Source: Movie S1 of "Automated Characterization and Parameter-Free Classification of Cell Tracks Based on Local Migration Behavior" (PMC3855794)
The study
The authors develop computational measures that describe the tracks of single migrating cells, and use them to group tracks by migration behaviour. They test the approach on computer-generated tracks and on tracks of real cells.

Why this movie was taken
It is the real-cell data set. Neutrophils were isolated from the bone marrow of a C57/BL6 mouse by red-cell lysis and negative immunomagnetic selection, suspended in RPMI-based medium with serum, placed in an Ibidi channel slide and left to settle for ten minutes. They were imaged on an inverted culture microscope with environmental control and conventional widefield illumination (another passage mentions confocal microscopy). No fluorescent marker, added chemoattractant or other treatment is described. It is a single greyscale panel without a printed clock or scale bar. The frame interval and pixel size are missing from the text available here; some cells were tracked for more than four hours. Cell centroids were followed by hand in two dimensions. About half of the file's 601 frames are distinct, so images may repeat.

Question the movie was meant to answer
How do individual neutrophils move over time, and does the manner of movement differ between cells?

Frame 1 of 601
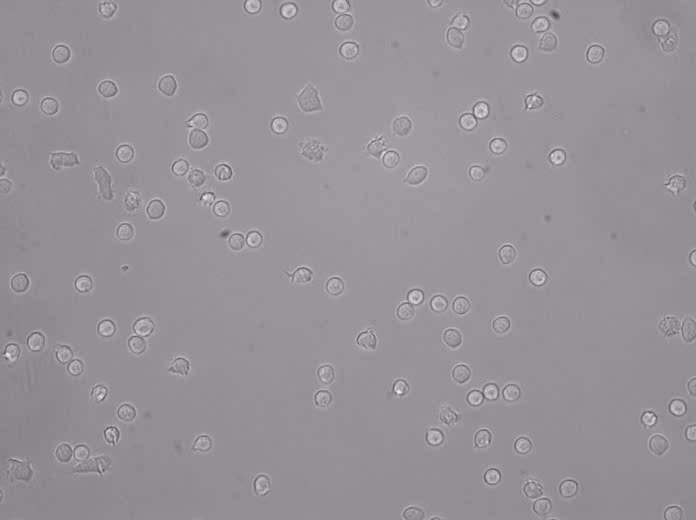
These are mouse bone-marrow neutrophils, probably with some less mature or contaminating cells left after selection, resting on a channel floor with no added chemoattractant. A motile neutrophil is known to polarise itself: Rac and Arp2/3 drive actin growth into a ruffled front, while RhoA and myosin II contract the rear into a uropod, and integrins provide grip. Without an imposed gradient, its direction should depend on internal polarity, chance, contact and whatever neighbours secrete. The experiment asks how far and how steadily each cell travels, and whether cells differ in the way they do it.

The population is already mixed. Most cells are compact and round with smooth outlines, as expected of unpolarised cells that have settled but hardly spread. A minority have broken symmetry: some are elongated or flattened with angular, ruffled edges, others bristle with short projections, and one near the centre trails a thin process that is probably a tail or retraction fibre. These cells have probably been activated by handling or by contact with the surface. Polarised cells lie beside round ones and their long axes point in various directions, so nothing suggests a shared cue. Shape alone does not prove migration; later frames must show which cells actually move.

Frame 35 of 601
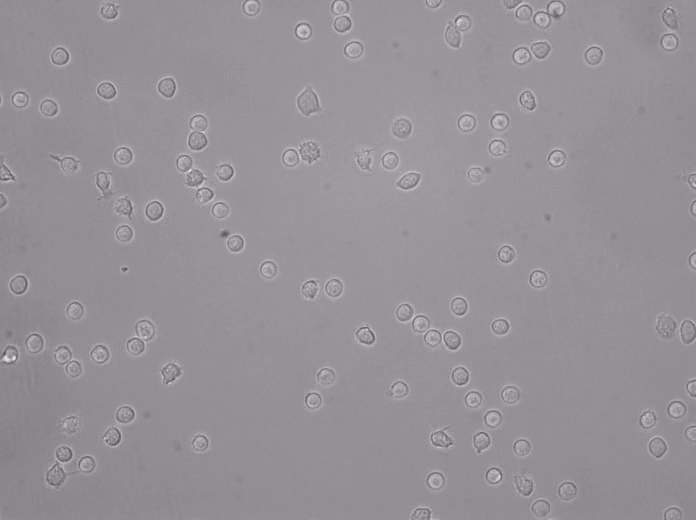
The population now separates shape activity from travel. The irregular cells are remodelling their cortex vigorously but covering little net ground: the flattened, elongated cells on the left contract, bristle and elongate again, and one ends with a long thin tail. This repeated gain and loss of asymmetry suggests that actin protrusion and myosin contraction are active, but that no front stays dominant long enough for persistent migration. The tailed cell near the centre soon pulled its process in and moved only slightly, toward a round neighbour.

Several smooth, round cells moved farther, one leaving its partner by about two cell diameters without a visible front or uropod. These movers, scattered across the field, shift largely in the same direction while many round neighbours stay put. Weakly attached cells carried by slow flow or a slight tilt would explain this better than chemotaxis, so some displacement is probably passive.

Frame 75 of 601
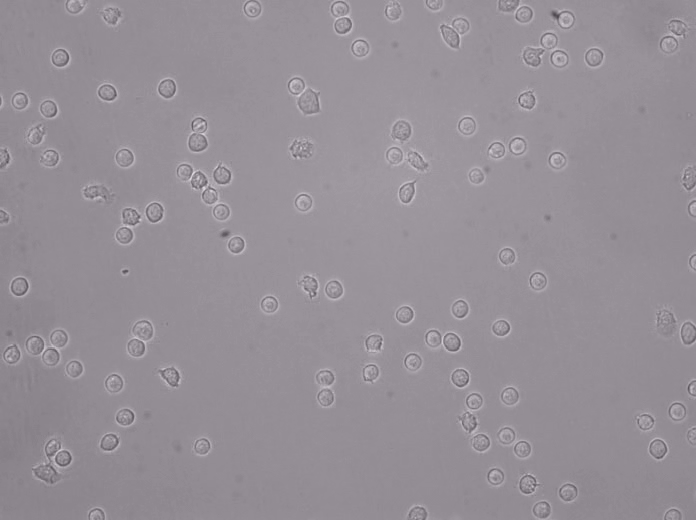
Some irregular cells now turn shape activity into crawling. The ruffled cell near the centre rounds a smooth neighbour, squeezes between it and an elongated cell, and emerges on the far side more than two cell diameters away. The elongated cell swings round and ends teardrop-shaped, its tip toward the crawler, so the two were probably briefly attached. Another cell, lower down, stretches and travels sideways and upward before stopping beside a neighbour. My statement that irregular cells cover little net ground was therefore too broad.

These paths run across or against the motion of several smooth cells, which still glide the same way without visible fronts, strengthening the case for passive drift. One stops against a large, spread cell, probably blocked or held by it.

On the left, an elongated cell keeps its axis for a while, contracts, then spreads along a new one. Its polarity, and presumably actin assembly, resets instead of persisting.

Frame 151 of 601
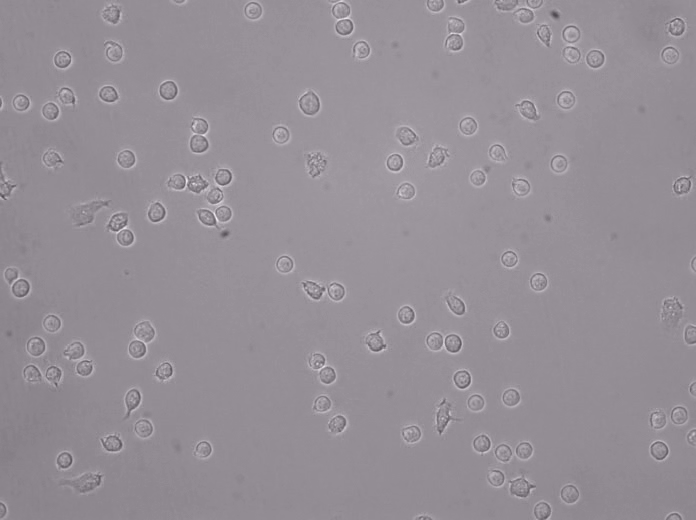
Round and polarised now look like states that a cell can pass through, at least for some of this population. On the left, a smooth cell rests beside a dark particle, then elongates, moves to a round neighbour and passes partly around it, trailing a thin tail opposite to its travel. That fits an actin-driven front and a contracting uropod, with late detachment at the rear, and drift would not explain it. Farther down, a drifting round cell becomes pointed, then moves sideways to another cell.

The switch is reversible: the round neighbour of a ruffled central cell stretches away, then returns to a round shape beside it. More cells are irregular now, especially in the lower-left cluster, so activation is probably spreading through handling, adhesion or neighbour signals.

Polarity still does not guarantee travel. The spread cell on the left repeatedly extends and contracts with little net displacement, while one smooth cell below the upper centre glides nearly four diameters along the course other smooth cells take, still probably passively.

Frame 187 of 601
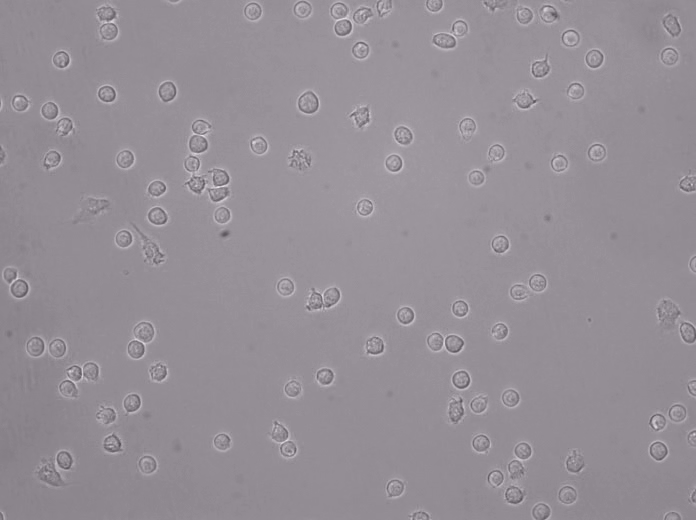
Several ragged cells now crawl decisively, and contact with round neighbours does not stop them. One above and right of the centre wedges between two smooth cells, comes out the other side and ends about five diameters away. On the left, another works round its round neighbour, then leaves with a ruffled front and a long tail pointing back toward it. Actin growth probably drives that front, with the rear slow to detach.

Below and right of centre, a round cell elongates, travels with a thin trailing process and rounds up beside a neighbour, a full polarity cycle. A tail alone predicts little: the teardrop cell at lower left withdraws its tail almost in place, and the spread cell on the left gathers away from its extension, then re-spreads near its starting place.

Crawling and drift separate more clearly here. Most smooth cells that travel still glide in the common direction, as weakly attached cells would in slow flow or on a slight tilt. Two compact cells near the upper centre move leftward instead, and both show a pointed or ruffled edge while they do so, so they probably crawl.

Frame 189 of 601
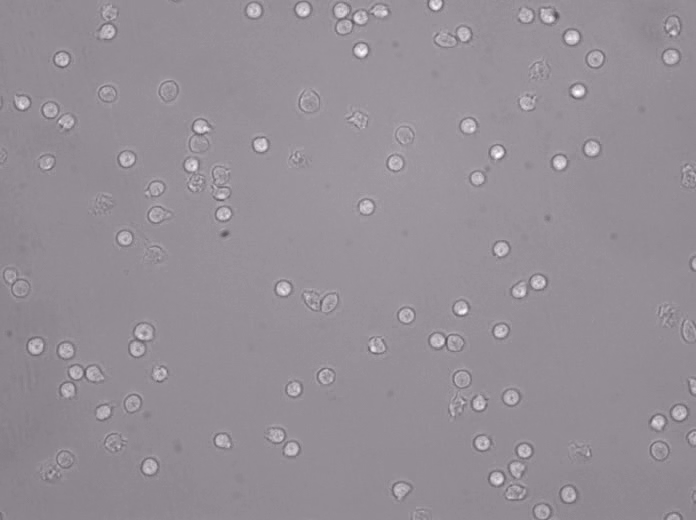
The simultaneous brightening of the round cells is almost certainly a focus change, not a neutrophil response, but it helps show how the cells sit. Compact cells now act like small lenses with bright centres, as expected of tall, weakly spread bodies. The ragged cells stay faint and granular, consistent with thin bodies flattened against the floor.

Some active cells also change shape in ways focus alone would not explain. The elongated spread cell on the left has gathered into a shorter form, while a round cell near it has become teardrop-shaped. The left-hand crawler's long tail drops out of view, but so thin a process would be lost out of focus, so nothing here shows that its rear has let go. The smoother outline of the ruffled central cell may be defocus too.

Most round cells barely move, and the population's displacement is no larger than over neighbouring frames, so the recording appears continuous through the refocusing. The reshaping is simply fast: an edge or a spread body can remodel within a single step.

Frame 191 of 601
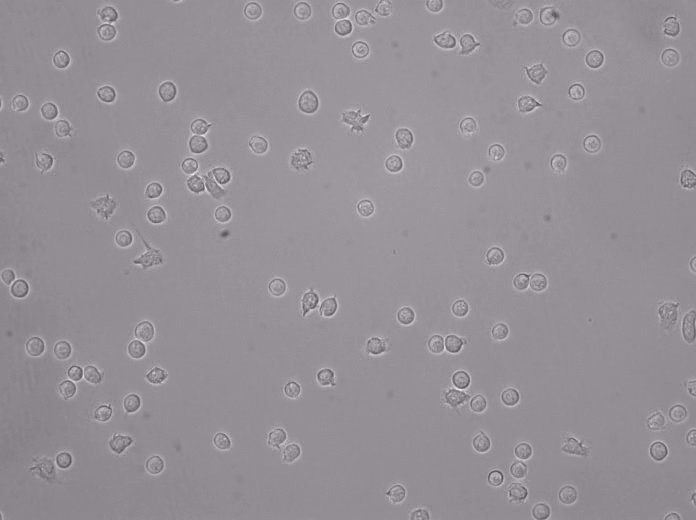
The active neutrophils reshape their edges much faster than they relocate. With focus restored, the left-hand crawler's long tail is plain, pointing toward its round neighbour. The rear still seems anchored while the front stays ragged, consistent with slow release of adhesions.

Other changes go beyond focus. Near the upper centre, a round cell beside an elongated one becomes pointed, while the teardrop cell on the left rounds up almost in place. Right of centre, the ragged cell swaps its upright shape for a broader, spiky one touching two round neighbours. In the central pair, the ruffled cell draws out a new point and its spindle-shaped partner shortens. Several round cells sprout a single small projection, probably local actin growth or a bleb, though sharper focus may reveal existing ones. Most centroids shift less than a cell diameter, so this is mainly cortical remodelling, not sustained migration.

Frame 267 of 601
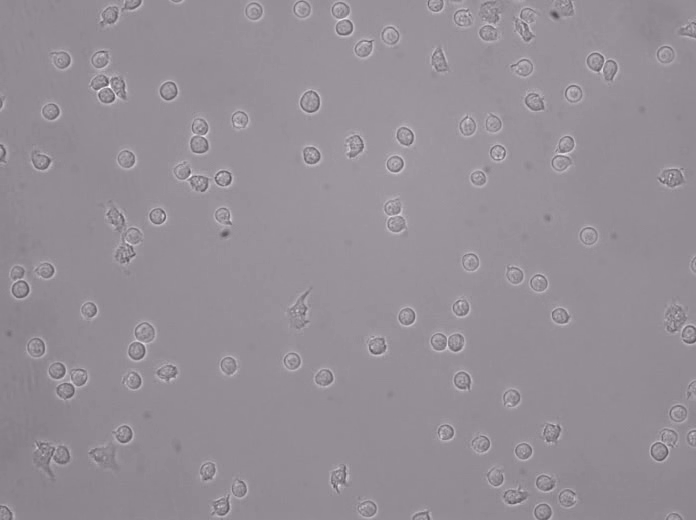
The population spans quiescent, remodelling and travelling cells, and the polarised travellers share no direction. In the lower left, one cell leaves its cluster, passes a motionless round pair and travels about eight diameters rightward, with a ragged trailing process midway. A round cell from the other side turns angular and runs about nine diameters leftward before rounding up. Opposite paths in one neighbourhood point to self-generated polarity in cells that show a front. Cells that travel while staying smooth still mostly take the common course, so drift probably continues beneath the crawling.

Movement is also spreading through the population: about a quarter of tracked cells now shift more than one diameter within twenty frames, against about one in sixteen near frame 61.

Activity without travel persists. The ruffled cell between those paths bristles almost in place, and a lower-left cell flattens, gathers up and flattens again, probably alternating actin-driven spreading with myosin contraction. Of two bristly cells above the centre, one becomes smooth, so that state is reversible too.

The long-tailed left-hand crawler soon returned to its round neighbour, so its departure was not the sustained escape I implied. The central ruffled cell ends spread, with a long tapered process, its partner gone.

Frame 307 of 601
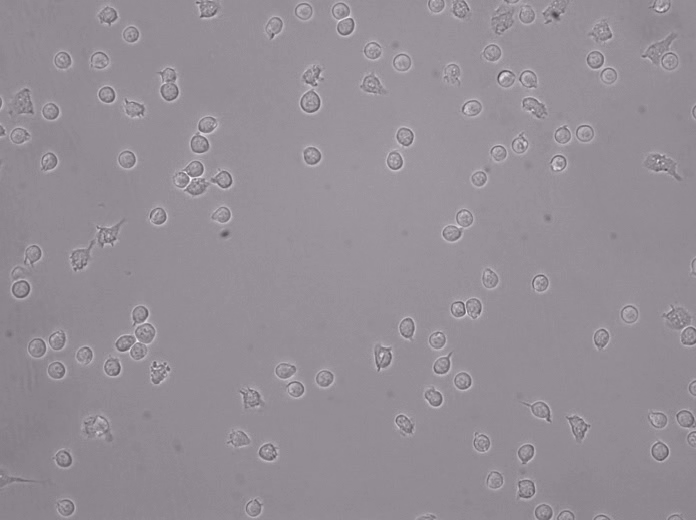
Polarity now becomes sustained crawling in several cells, while contacts break and re-form. The central ruffled cell shows the clearest sequence: its tapered process thins and disappears as the body moves the other way, passing a round cell to finish about five diameters off. That process was therefore a trailing rear, probably freed as adhesions gave way and myosin contracted. Another ragged cell, above the centre, crawls a similar distance in roughly the opposite direction and stops against a large round cell, while a nearby round pair barely moves. Neither flow nor a shared gradient would easily explain both.

Round cells also choose new partners. The left-hand one slips away from its two ragged neighbours, elongates and joins a round cluster, so it was not just the passive anchor I implied. Right of centre, a pair separates: one cell apparently joins a new neighbour while the other moves on past. These contacts are probably brief adhesions or chance collisions; attraction by secreted signals remains possible but unshown.

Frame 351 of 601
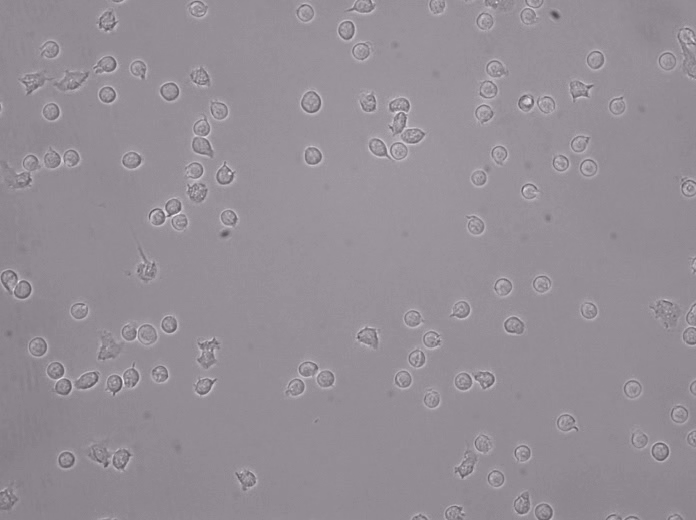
The neutrophils are switching between resting, crawling and rounded states, each on its own schedule. Right of centre, one compact cell slips round its partner and moves away steadily, ending over four diameters off, almost in the place of another round cell. That cell stayed put for over half the interval, then turned angular and ran off. Its delayed start fits spontaneous polarisation; the first cell's even course may owe something to drift.

The reverse switch is just as clear: above these, an elongated ragged cell draws in its edges and becomes a compact, highly refractile ball that puts out a small bright lobe. Its neighbours look unchanged and no second cell lies over it, so this is neither refocusing nor overlap. Strong myosin contraction and loss of grip probably round it up and bleb its surface, though injury is possible.

A smooth cell gliding the common way and several ragged cells reach the round pair above the centre, which becomes a six-cell group with elongated members. A secreted attractant such as LTB4, known in swarming (PMC7372224), could draw the crawlers, but chance contact suffices. On the left, one ragged cell crawls about five diameters and flattens among round cells, while another advances less, its long rear still trailing.

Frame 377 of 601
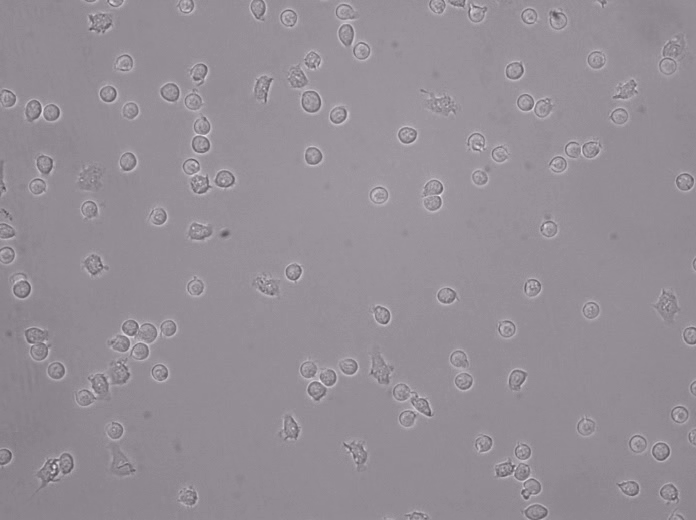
Contacts among these neutrophils are proving short-lived. The six-cell group above the centre breaks up early in the interval: a teardrop cell pulls away on a thin tether that soon parts, the smooth cell at the other end glides on in the common direction, and a ragged member leaves another way and spreads thin. That weakens the swarming idea, since an attracting cluster should hold or recruit cells. Right of centre, two cells then approach from different directions, one over nearly five diameters, and end side by side, so attraction is not excluded, though collision suffices.

Below, two ragged neighbours separate, each crawling roughly five diameters along diverging paths, which fits self-generated polarity better than a shared cue. The long-tailed cell on the left finally draws in its tail and turns, finishing about three diameters to one side of the tail's axis; rear adhesions probably released and actin rebuilt a front elsewhere.

The refractile ball pushes out a small rounded lobe, takes it back and becomes a compact cell of ordinary contrast. It can be followed throughout, so this was reversible blebbing, not death. Blebs are known to be inflated by pressure from the contracting actomyosin cortex (PMC3989058).

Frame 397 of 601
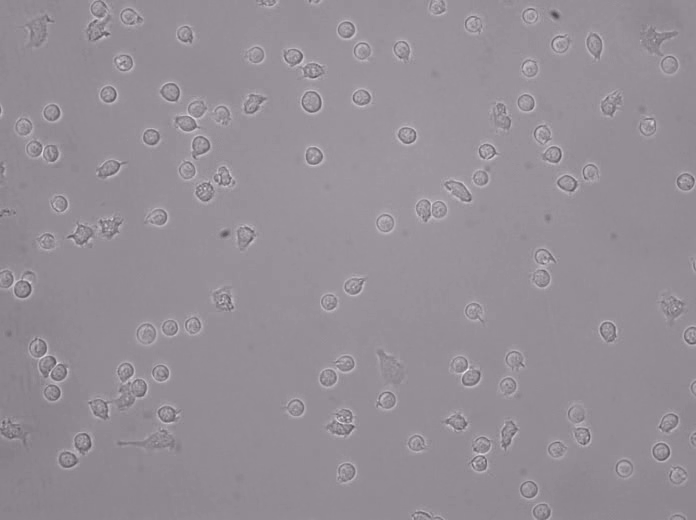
Contact among the ragged neutrophils now forms and loosens in full cycles. On the left, a broadly spread cell draws into a long shape, moves about two diameters to a round neighbour and gathers into a spiky body, while another ragged cell closes in. Four cells briefly cluster, then a round member turns teardrop-shaped and leaves, and the ragged pair loosens. Below the centre, the two ragged cells that diverged stay apart. One turns aside and spreads thin on its own; the other meets a different ragged cell coming from the opposite side, with a round cell between them. New contacts therefore come from crossing paths, not from old partners finding each other again.

Polarity is clearest in the lower-left spread cell: its body advances about two diameters while the rear stretches into a long taper, probably because adhesions release more slowly than actin extends the front. A flat cell below the centre instead spreads thinner almost in place.

Another cell crosses the dark particle and leaves it behind, so no uptake is evident, if the speck is in the channel at all. The round cluster on the left also disperses.

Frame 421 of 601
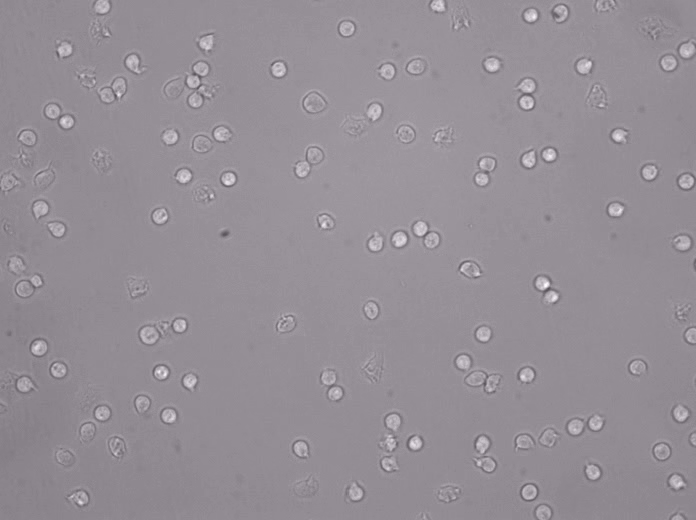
The neutrophils show that a cell can hold its course while changing shape, and that some contacts last. Right of centre, the elongated cell rounds, broadens into a ragged sheet and gathers again, yet keeps moving in much the same direction for about four diameters. Its polarity probably survives these cycles of actin spreading and myosin contraction. Above it, a bristly cell creeps steadily for about three diameters, more slowly.

Below the centre, another cell does something different: its outline breaks into many small rounded lobes, with little net movement. This looks like vigorous blebbing, in which myosin squeezes and membrane lifts off the cortex; it could be contraction on weak adhesion or early injury.

Two round pairs nearby stay together for most of the interval, their members pivoting around each other, so "short-lived" was too general for these contacts. Other round cells assemble into a loose row of four; one arrives teardrop-shaped from below, and weak adhesion or chance meeting would suffice.

The lower-left tapered cell gathers back toward its taper and ends compact, about two diameters back, so the advance I described did not persist; its rear probably stayed anchored while the front let go. The final brightening of round cells is another focus change, which may hide thin tails.

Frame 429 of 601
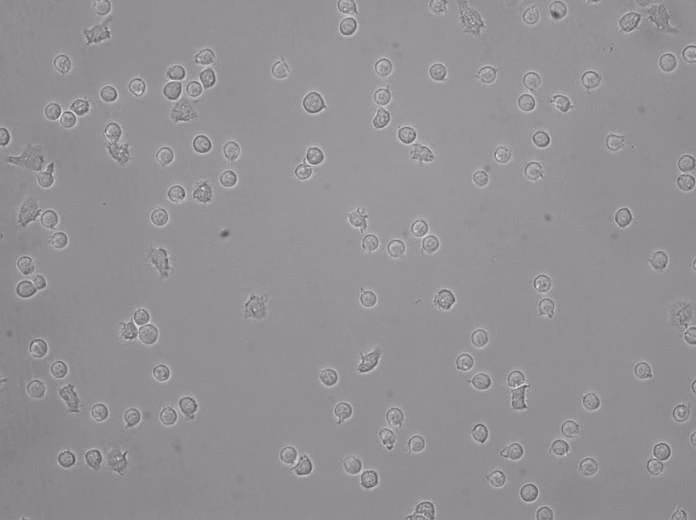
Adhesion at the rear can hold a neutrophil back even after its body has moved off. On the left, the teardrop cell shifts about one diameter while its process stretches to a tip that stays near a ragged neighbour, then the body returns as the process shortens. The tip probably stayed bonded to the floor or the neighbour while myosin contraction reeled the body in. That neighbour meanwhile flattens into a broad sheet.

Ragged cells also change partners. Right of centre, one leaves an elongated cell, which rounds up, and presses against another round cell. Below that cell on the left, a solitary ragged cell turns its long axis about a quarter-turn while moving some two diameters, so its polarity probably reorganises without contact.

Two round pairs right of centre, probably those I described as lasting, have now separated, so their contacts were only longer-lived. The blebbing cell below the centre draws in most of its lobes and becomes compact again, so its blebbing looks reversible, not lethal. Restored focus explains the round cells' dimming and probably many newly visible small projections.

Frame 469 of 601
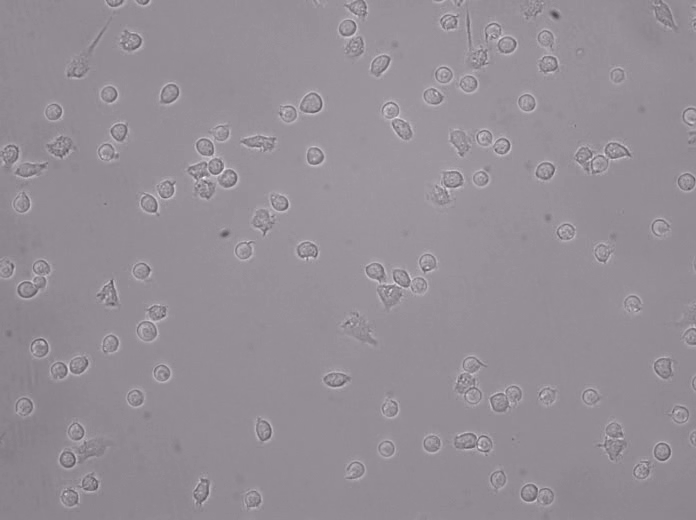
Flat spreading and crawling now look like alternating states in these neutrophils. Left of centre, a flattened cell gathers into a spiky body and crawls fairly steadily leftward for about five diameters until it meets a round cell. An elongated cell below the centre does the reverse: it shifts a little, then thins into a broad sheet and stays almost in place. Actin spreading without a contracting rear would probably hold it there.

Two ragged cells near the upper edge draw out long, straight tails. In the left one the tail tip hardly moves at first while the body advances about two diameters, so lasting rear adhesion probably stretches the tail. The other's body shifts less.

Above the dark particle, a bristly cell stays put while round and ragged cells arrive and press against it. Attraction is possible, but many other contacts dissolve, so chance meeting followed by adhesion suffices. At lower left, an unequal round pair remains together throughout, so some contacts do persist.

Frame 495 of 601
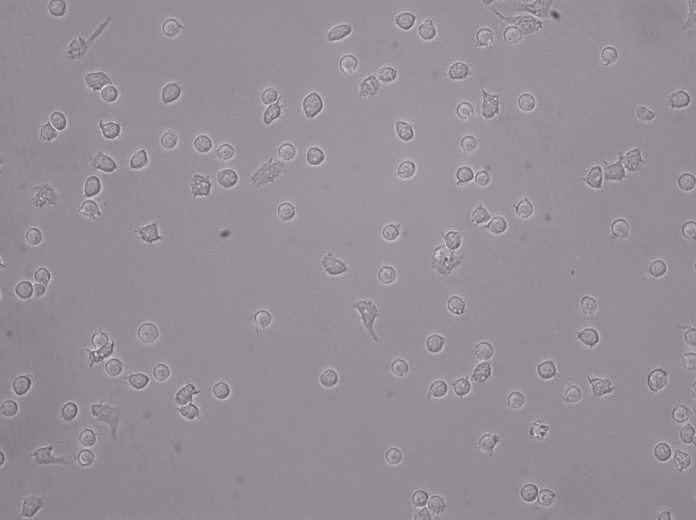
The flat neutrophils are regaining a front and a rear, but for some of them polarity converts to travel only when the rear lets go. The broad sheet below the centre narrows into a body with a long taper, reaches away from it, then draws back, with little net displacement; so my guess that it stayed put for lack of a contracting rear was incomplete, and anchorage probably holds it too. At upper left, the tailed cell's body shortens back toward its nearly fixed tail tip, so reeling-in can cancel an advance.

These anchored cells are now the exception. More than half the tracked cells shift beyond one diameter within twenty frames, the highest share so far, so activation has reached most of the population. Right of centre, a granular flat cell gathers into a spiky form and crawls about three diameters to join other cells, where a broad sheet then appears.

The clusters near the centre and above the dark particle disperse, leaving the bristly cell beside one round neighbour. A string of cells also forms briefly, then breaks into pairs. Lasting attraction therefore seems unlikely, while several isolated round cells remain nearly stationary.

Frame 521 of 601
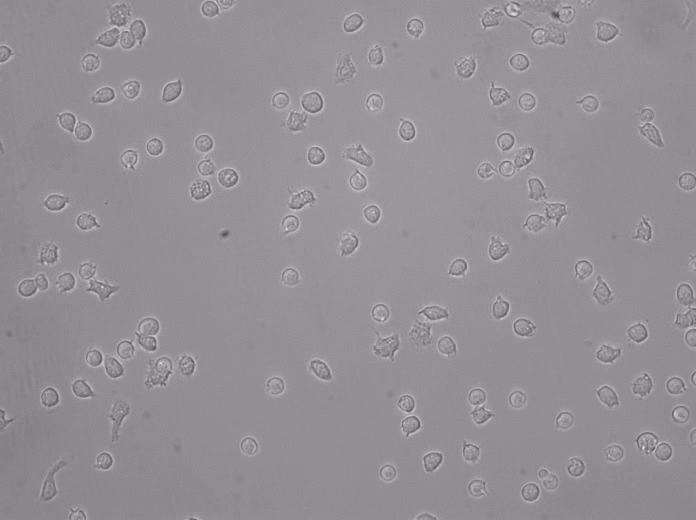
The sheet-like cells show that flattening, travel and contact can combine. Right of centre, a granular sheet and its compact partner apparently move together for about four diameters, the sheet gathering and re-flattening on the way. That makes flat spreading a poor sign of immobility, and the pair may stay linked by adhesion or simply share a path.

Other cells follow their own tapers. The upper-left cell is reeled in fully to its old tail tip, mostly early, then creeps slowly as neighbours join it. Below the centre, the tapered cell collapses into a spiky body that ends near its former tip, so the taper was an anchor or a new front, not a trailing rear. Two lower-left cells elongate almost in place.

At lower right, a bright cell covered in rounded lobes shifts nearly three diameters, then loses its brightness and gathers into a larger body with one smaller round lobe attached. No fragment drifts off. Two earlier cells here blebbed in much the same way and became ordinary again, so reversible, contraction-driven blebbing is a better guess than apoptosis, though this cell's fate is still open.

